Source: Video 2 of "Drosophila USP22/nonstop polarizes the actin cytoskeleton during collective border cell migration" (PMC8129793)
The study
Border cells are a small group of cells recruited from the follicular epithelium at the anterior of the egg chamber by a pair of polar cells. Normally they travel together between the germline nurse cells to the anterior border of the oocyte. The authors screened deubiquitinating enzymes by RNAi and examined not, the fly orthologue of USP22, in this process.

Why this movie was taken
To follow border cells live in a cultured egg chamber in which not is targeted by RNAi (slbo-Gal4, UAS-GFP/UAS-not IR). A control is filmed separately. slbo-Gal4 drives both the RNAi and GFP (green), which labels the outer border cells; the paper notes it also marks some centripetal follicle cells. Other green areas are not identified for this movie. Single panel, green channel only, confocal; the methods give z-stacks every 3 min. The printed clock runs from 0 to 135 min over 46 frames. Scale bar 50 µm. Anterior is probably to the left, but this is not stated for this movie.

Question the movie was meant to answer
How do the position and shape of the GFP-labelled border cells behave over time when not is targeted by RNAi?

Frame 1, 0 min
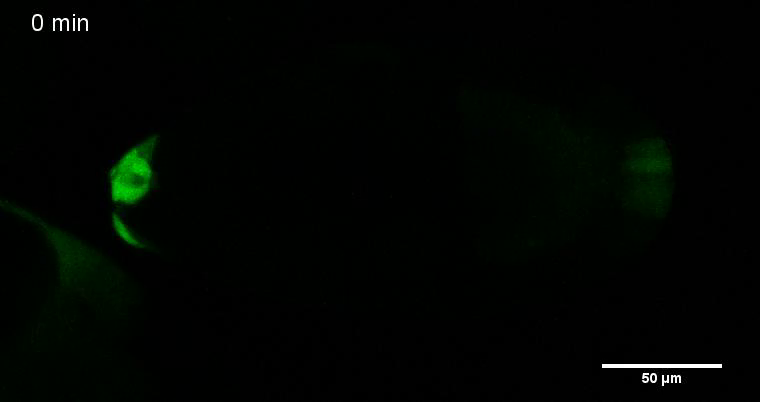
Border cells are still at the tip of this egg chamber, probably its anterior end. Normally, the paired polar cells secrete Unpaired, which activates JAK/STAT in neighbouring follicle cells and turns on slbo. The recruited cells surround the polar cells, loosen from the epithelium, and squeeze between nurse cells. They follow growth-factor cues from the oocyte, with E-cadherin providing both cohesion and grip on the germline. USP22 orthologues remove ubiquitin from histone H2B within the SAGA complex, so losing Not could alter expression of genes the cells need for migration. This movie tests whether cells targeted by not RNAi can detach, extend and advance.

The slbo driver is active, so these cells have at least begun to take on border cell fate. The brightest group is compact and rounded, with a dim interior that may be unlabelled polar cells or a nucleus. A dimmer tapered cell extends from it along the chamber's contour, probably an epithelial neighbour with weaker slbo-driven GFP, and a thin crescent-shaped cell lies flat beside the group, more like epithelium than a forward protrusion. Weak GFP at the opposite pole probably marks posterior follicle cells. If the fainter domain before it is the oocyte, the oocyte is roughly 65–70 µm long and fills a little over a third of the chamber, which suggests stage 9. Most wild-type clusters detach at oocyte lengths of 50–70 µm (PMC9519887), so this cluster is near the late end of its normal window, though one frame cannot show whether it is stalled.

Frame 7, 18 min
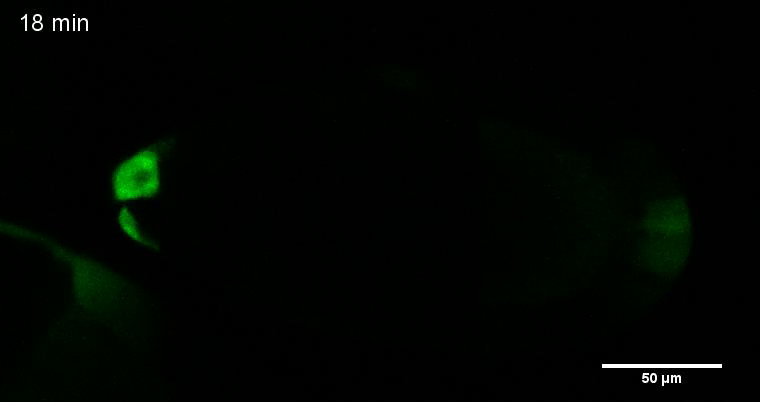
The border cells remain at the anterior tip without net advance over 18 minutes. The whole chamber turns and drifts in culture, carrying the posterior follicle cells with it, but the spacing between the cluster and the posterior pole does not shrink. Average speeds reported for normal border cells range from about 0.24 µm/min (PMC12448311) to about 1.5 µm/min (PMC5382290), or very roughly 4–27 µm in this time once under way, and detachment itself can take longer.

The cells are not inert. The main group shifts from rounded to more angular, probably through changing actomyosin tension or contacts with neighbours, though slight focus changes could contribute. At 15 min a small, faint bump faces the nurse cells, but it is gone at 18 min, so it is at most a failed protrusion. The dim tapered cell still follows the chamber surface, and the crescent cell stays beside the group, shorter and thicker in this view. This fits cells that change shape without a sustained leading protrusion or a clean release from the epithelium, but the interval is too short to tell a block from a delay.

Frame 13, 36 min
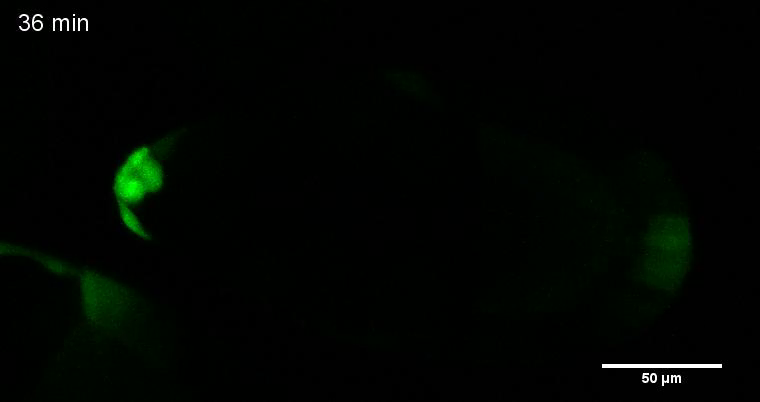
The border cells keep remodelling but still do not leave the anterior tip. At 24 to 27 min a blunt bulge, about 5 µm long, pushes from the main group toward the nurse cells, then rounds back into the group by 30 min. This is clearer than the earlier bump, so the cells can at least deform toward their normal path. In normal clusters, guidance receptors activate Rac at the front, and E-cadherin grip on nurse cells helps stabilise one long protrusion; wild-type clusters about to detach hold extensions of up to 18 µm for most of half an hour (PMC9519887). Here that stabilisation probably fails, though GFP shape alone cannot say which step is missing.

The dim core elongates and then largely fills in, leaving a lobed outline by 36 min, as cells shift around one another or the group rolls through focus. The crescent cell comes into contact with the main group from 24 min, closing the visible gap, while the dim tapered cell persists along the chamber surface. Spacing to the posterior pole is essentially unchanged, so this activity has produced no net migration.

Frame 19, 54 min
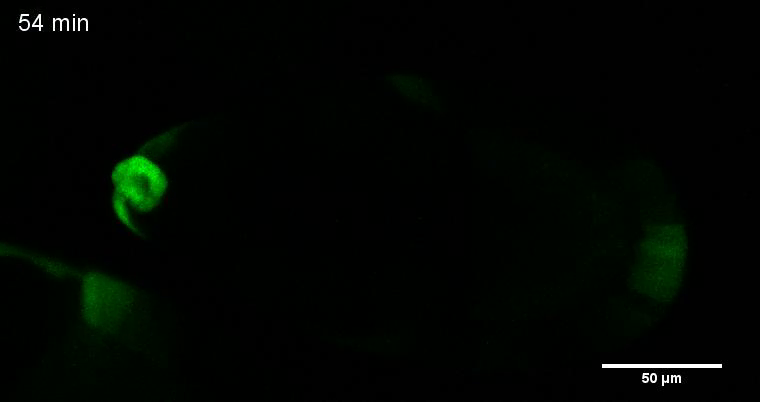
The border cells make another attempt to extend toward the nurse cells, but it collapses and they stay at the anterior tip. From 39 to 45 min the main group pushes out a broad blunt bulge, reaching about 7 µm beyond its body at 42 min, and by 48 min this has narrowed to a knob roughly 5 µm long. By 51 min it is gone and the group has rounded up again. The protrusion follows the same direction as the earlier one, so the cells probably still have some front-facing polarity. What they seem to lack is lasting traction, or enough release from the epithelium to pull the group forward.

The dim core has reopened, giving a ring by 54 min. This fits labelled border cells surrounding unlabelled polar cells, though one cell's nucleus remains possible. The crescent cell still joins the group at its base. The tapered cell along the chamber surface is clearly dimmer than the group, as expected for an epithelial follicle cell with weak slbo-driven GFP, and more of its length is now visible.

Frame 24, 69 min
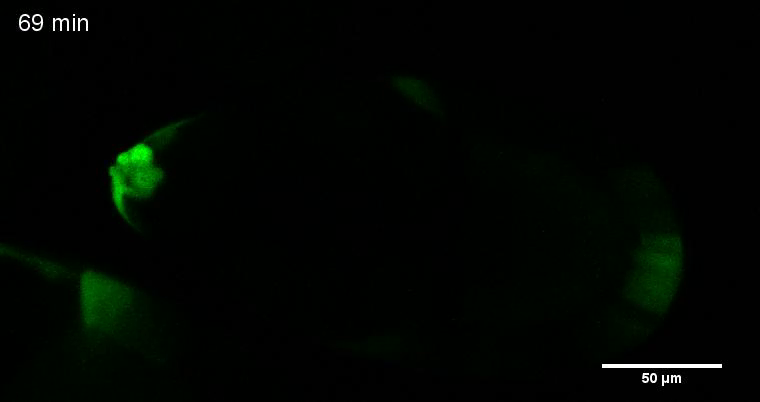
The border cells spend this interval reshaping in place rather than reaching forward, and they remain at the anterior tip with the distance to the posterior pole essentially unchanged. From 54 to 63 min the group stays a compact ring with no bulge toward the nurse cells like the earlier ones. At 66 min it becomes angular, with one corner drawn along the chamber surface toward the dim epithelial neighbour.

By 69 min the group has become lobed: bright, rounded lobes roughly 5–8 µm across stand on its outer, epithelial side, and the dim core has largely filled in. Cells rounding or contracting could cause this, as could the group rolling and bringing other cells into focus. The side facing the nurse cells shows only blunt lobes. Shape change in several directions weakens my suggestion of a persistent front-facing polarity. The crescent cell still trails from the base along the surface, consistent with incomplete detachment, although GFP alone cannot show attachment.

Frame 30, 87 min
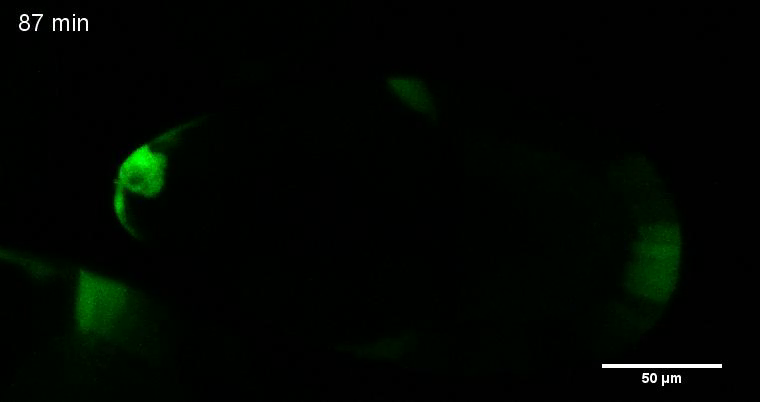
The border cells stay at the anterior tip and keep pulling against their surroundings instead of moving inward. The bright outer lobes seen at 69 min run together within about 3 to 6 min, and the outline is mostly rounded by 78 min. Their GFP does not disperse: it forms one bright cap on the outer, epithelial side that is still there at 87 min. The cap is probably one or two brightly labelled cells holding their place, so the group is not visibly tumbling in this interval. The return to a rounded outline also argues against the group breaking up or dying.

From 81 to 84 min the outer side flattens against the chamber surface and is drawn into a peak that meets the dim epithelial neighbour, and a smaller peak remains at 87 min. A similar corner formed there at 66 min, so the cells are probably still anchored at this site, although tension cannot be seen directly. The crescent cell also remains joined at the base, now through a narrower neck. Toward the nurse cells there are only short, blunt lobes, and the dim core is again enclosed by labelled cells. The cluster therefore appears to hold together, with failure lying more in release or sustained protrusion than in cohesion.

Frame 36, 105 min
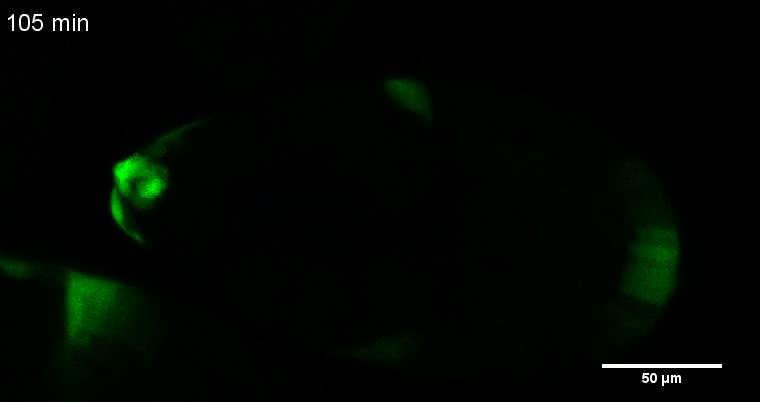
The border cells rearrange around their core without leaving the anterior tip, and the distance to the posterior pole is still unchanged. The peak drawn toward the dim epithelial neighbour relaxes by 93 min, which weakens my earlier reading of a fixed anchor there, though the two cells still lie side by side.

From 93 to 99 min the labelled cells form an open ring around a larger, more central dim core about 7 µm across, as expected if border cells enclose unlabelled polar cells. By 105 min the ring resolves into bright masses on its outer and inner sides, probably individual cells shifting or the group rolling through focus. A cleft deepens beside the crescent cell around 96 to 99 min, but the two remain closely apposed, so nothing shows a completed release. No long protrusion enters the nurse cells.

GFP patches on opposite sides of the chamber, just anterior to the oocyte, keep brightening and may be centripetal cells. The oocyte still fills only about 39% of the chamber's length, which suggests late stage 9. In the study's control movie similar patches appear only when the cluster has nearly reached the oocyte, so these border cells are probably late for their chamber.

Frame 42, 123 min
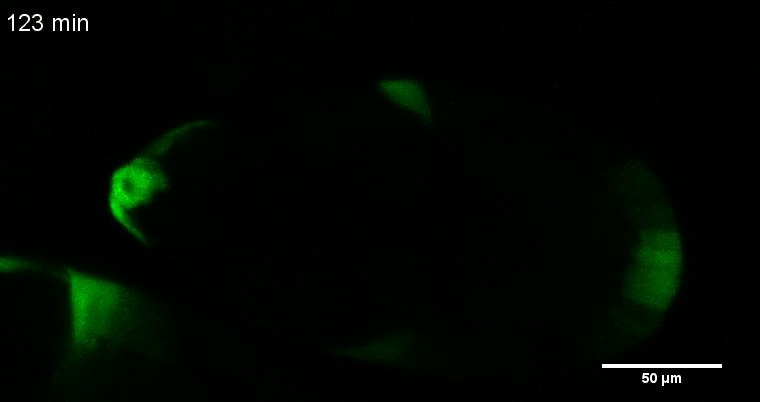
The border cells draw back together rather than separate, and after two hours they are still at the anterior tip. The cleft beside the crescent cell remains at 108 to 111 min, is only a faint line at 114 min, and is gone by 117 min. From then the cell runs smoothly into the main group, its thin end still following the chamber surface. The earlier cleft was therefore not the start of release, although GFP alone cannot distinguish tight contact from overlap.

The separate bright masses even out into a closed ring, so the cells probably shifted or rolled without breaking apart. The core shrinks from an elongated gap to a round spot only about 3–4 µm across. That is small for a polar-cell pair, so it may be one polar cell, a shallow slice through the pair, or a nucleus.

By 123 min a short, notched lobe, dimmer than the rest of the group, faces the nurse cells, no larger than earlier failed bulges. Spacing to the posterior follicle cells has not shortened, and continued shape change without traction still fits a block in detachment or sustained protrusion.

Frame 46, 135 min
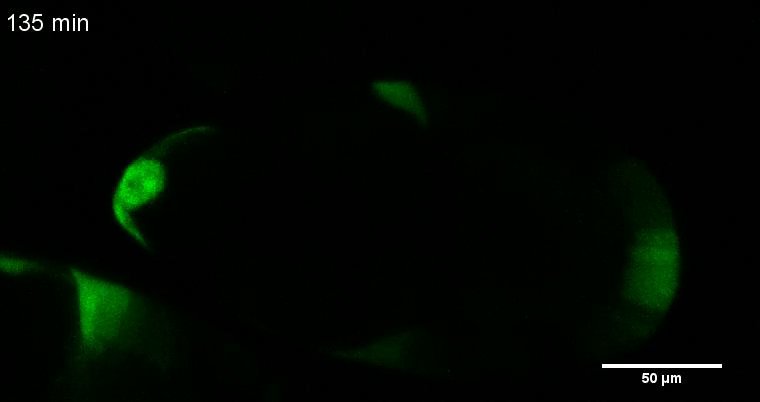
The border cells end the movie where they began, at the anterior tip, after one more failed extension. The dim notched lobe that faced the nurse cells broadens at 126 min toward the chamber surface, and by 129 min the group is drawn into a peak, about 7 µm beyond its body, directed at the dim epithelial neighbour. The lobe probably swings sideways rather than simply pulling back, so the protrusion is redirected along the epithelium, though one cell retracting as another extends would look similar. The peak shrinks through 132 min and the group is a smooth oval by 135 min. This recurring peak suggests a contact that is repeatedly loaded and released, rather than a fixed anchor, though rolling could contribute. The crescent cell stays joined at the base, and the core widens briefly at 132 min before largely filling in.

Spacing to the posterior follicle cells is essentially unchanged after 135 min. The cells are motile and cohesive but never visibly detach or hold a long protrusion. Not probably supports expression of genes needed for these steps, but it also stabilises the actin regulator SCAR outside SAGA in other fly cells (PMC6693919), which could affect protrusion directly. One chamber cannot separate these, and the control must exclude a culture effect.

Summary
Border cells normally form when polar cells activate JAK/STAT in neighbouring follicle cells. They then detach, extend toward the oocyte and pull themselves between nurse cells using E-cadherin. Here the slbo driver is active, so cells targeted by *not* RNAi have at least begun to take on border cell fate, yet they stay at the anterior tip from 0 to 135 min. The whole chamber tilts and drifts, but the cluster remains about 225–233 µm from the posterior edge. The oocyte, if correctly identified, is already about 65–70 µm long, at the late end of the 50–70 µm range in which most wild-type clusters detach (PMC9519887).

The cells are active throughout. Short bulges face the nurse cells at 15, 24–27, 39–48 and 123 min; the first three collapse within about 12 min and the last appears to swing toward the epithelium. The group becomes lobed at 69 min, carries a bright outer cap from 72 to 99 min, opens into a ring around a dim core at 93–99 min, and ends as a smooth oval. Peaks along the chamber surface form at 66, 81–87 and 126–132 min, then relax. The crescent cell meets the group from 24 min and remains closely apposed. The cluster probably lacks release, lasting traction, or both.

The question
The movie answers the position question clearly for this chamber: the labelled border cells make no net advance, as the 0, 36, 69, 105 and 135 min frames show. In the study's control movie the cluster covers roughly a sixth of the chamber's length in the same time. The shape question is answered partly. The group stays compact and keeps remodelling, from a ring at 0 min to lobes at 69 min, separate bright masses at 105 min and an oval at 135 min. Its longest inward bulge, about 7 µm at 42 min, is slightly less than the radius of the group's body, whereas the control holds a front protrusion two to three times its body radius for its first 90 min. Rolling or focus changes may contribute to these shapes. The movie does not show whether attachment, guidance or traction fails, and attributing the failure to Not loss needs more chambers. Migration beginning after 135 min also remains possible.

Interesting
1. Probable centripetal cells gain GFP while the border cells stay put: one patch just anterior to the oocyte brightens steadily from about 36 min, and the opposite one is faint at 36 min and rises through 135 min. Posterior follicle cells double in brightness and the adjacent chamber also brightens, while the border cells change little. Egg chamber development may continue independently of migration; in other work centripetal cells migrate normally when border cells are misplaced (PMC10112906). Confidence is moderate that GFP rises, because the oocyte's own faint signal falls meanwhile, and low for the cell identity. Full-depth stacks with a membrane marker and stage measurements would test it.

2. The dim epithelial neighbour's visible length grows from roughly 11 to 30 µm by 108–135 min without clear thinning. The gain comes mainly in two steps, at about 27–45 and 99–108 min. Turning into focus or brighter GFP could reveal more of it, or it may be spreading like a stretched follicle cell. Confidence is low. Membrane and E-cadherin imaging, then laser cutting at the contact, would test this.

3. The inward bulges last only minutes. Wild-type clusters hold extensions of up to 18 µm for most of the half hour before detaching, and clusters that cannot raise E-cadherin make shorter, briefer ones (PMC9519887). Protrusions may therefore start here but fail to stabilise. Confidence is moderate for the brief lifetimes and low for the cause, since Not also stabilises the actin regulator SCAR in other fly cells (PMC6693919). Rac activity, SCAR levels and E-cadherin tension sensors, compared with controls, could separate poor guidance, weak protrusion and poor grip.

